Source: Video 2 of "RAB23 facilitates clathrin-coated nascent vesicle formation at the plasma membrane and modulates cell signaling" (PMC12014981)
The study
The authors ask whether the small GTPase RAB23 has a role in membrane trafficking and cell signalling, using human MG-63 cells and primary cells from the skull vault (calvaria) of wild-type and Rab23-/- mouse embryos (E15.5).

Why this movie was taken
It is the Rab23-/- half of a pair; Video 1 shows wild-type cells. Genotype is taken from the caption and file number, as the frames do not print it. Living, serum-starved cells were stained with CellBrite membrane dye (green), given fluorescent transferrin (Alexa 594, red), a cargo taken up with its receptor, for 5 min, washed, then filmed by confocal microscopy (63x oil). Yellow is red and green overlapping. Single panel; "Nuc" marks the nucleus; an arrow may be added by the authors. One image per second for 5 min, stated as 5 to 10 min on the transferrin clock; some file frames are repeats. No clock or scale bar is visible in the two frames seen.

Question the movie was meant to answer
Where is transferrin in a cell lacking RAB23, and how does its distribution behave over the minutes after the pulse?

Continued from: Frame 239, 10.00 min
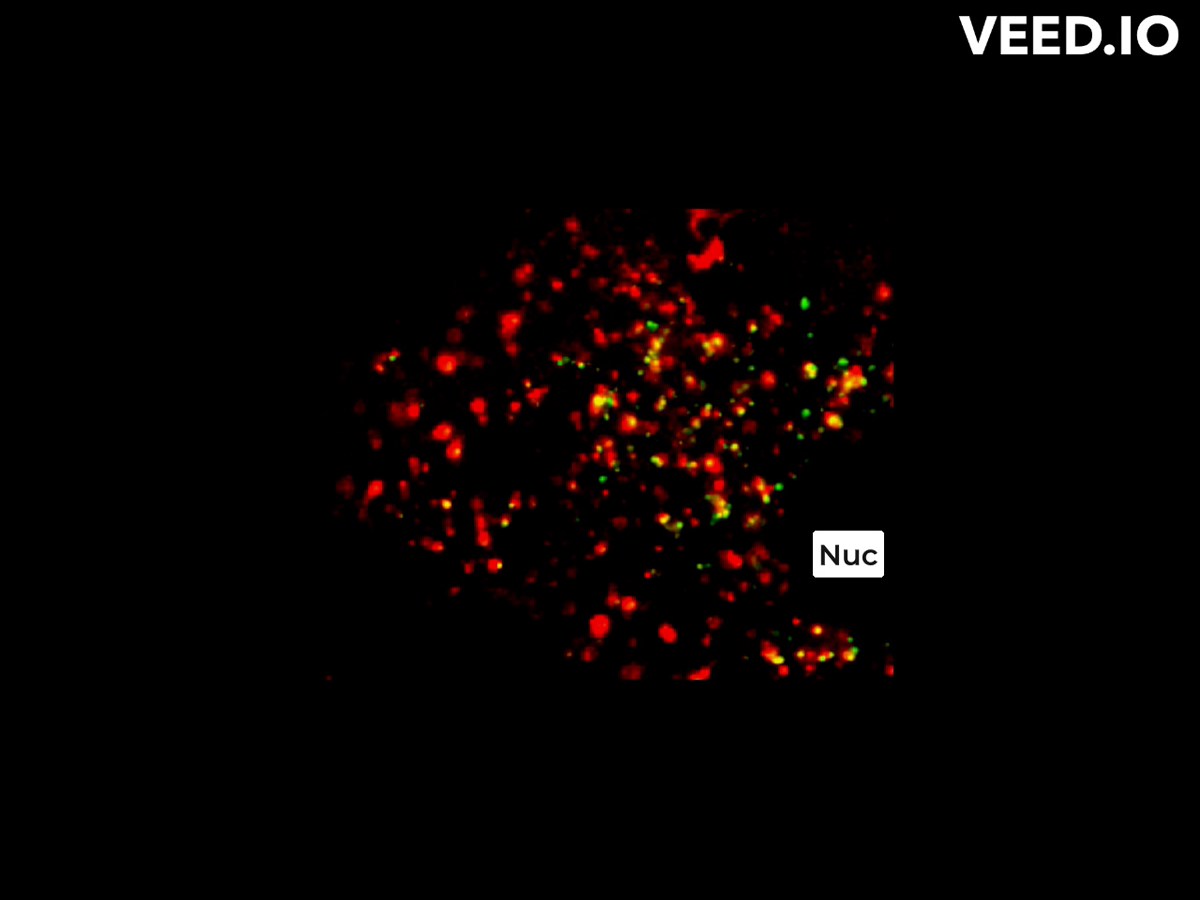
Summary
Transferrin normally enters with its receptor by clathrin-mediated endocytosis, passes through early endosomes, and returns to the surface directly or through recycling endosomes. In this Rab23-/- calvarial cell, transferrin already fills many puncta at 5.00 min: transferrin-rich ones toward the periphery, and CellBrite-rich or double-positive ones crowded near the nucleus. Endosomes first move in short, stop-and-go runs, both inward (5.67 to 5.95 min) and outward (6.1 to 6.81 min), probably driven by motors on microtubules. They also meet and part: a peripheral cluster forms by about 6.5 min, stays together for over a minute, then opens by about 8.15 min, which favours reversible tethering over complete fusion. From about 7.5 min one endosome has a transferrin punctum bridged to its outer side; this becomes a tail by 8.35 min and breaks into pieces by about 8.9 min, perhaps a recycling tubule but more likely adjoining endosomes, and no piece reaches the surface. Throughout, movement runs down: the typical step of a transferrin puncta falls by more than half between the first and last minute. At 10.00 min transferrin still spans periphery to juxtanuclear region.

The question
Partly. Without RAB23, transferrin occupies endosomes from the peripheral zone to beside the nucleus, and many remain peripheral throughout. The peripheral third of the field holds about 39 per cent of the transferrin signal at the start and 40 per cent at the end, and the mean distance from the nucleus does not fall. The signal itself halves in every zone, by bleaching, recycling or both. In the paired wild-type cell, the peripheral share falls from about 46 to 37 per cent and the signal shifts nearer the nucleus, and its endosomes stay somewhat more mobile. That difference is in the direction expected if RAB23 helps move transferrin inward. It does not prove it: each movie is part of one cell, bleaching may be uneven, newly internalised ligand could replenish the periphery, and balanced two-way traffic would look like slowed transport. Tracking and counts from many cells are needed.

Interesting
1. Endosomes slow steadily in both genotypes, with the mutant ending slower (typical step down about 58 per cent, against about 52 per cent in wild type). A shared decline suggests a common cause, such as imaging stress, cooling or maturing, more firmly anchored endosomes. High confidence in the slowing, low in its cause. Test: film fresh cells starting at 9 min, vary the light dose, and hold temperature.

2. CellBrite falls by about 87 per cent and transferrin by about 53 per cent, and CellBrite falls similarly (about 82 per cent) in wild type. Bleaching is likeliest; membrane turnover or dye loss is possible. Late loss of double-positive signal is therefore not evidence of sorting. Test: image matched unilluminated cells at 10 min.

3. The diffuse transferrin haze along one margin fades gradually, to about half by 6.81 min and almost completely by the end, while puncta there stay visible. Puncta across the cell become fewer and look no larger. Surface ligand may be entering or washing off; focus drift and bleaching could mimic this. Moderate confidence in the change, low in the cause. Test: acid-strip surface ligand before filming and block uptake with a dynamin inhibitor.

4. A large, transferrin-rich, CellBrite-poor structure at the upper margin persists and changes shape. It is cut by the border of the field, so it could be a membrane fold, trapped ligand or part of a neighbouring cell as well as a tubular endosome. Low confidence in its identity. Test: label transferrin receptor, RAB11 and actin in a wider field.

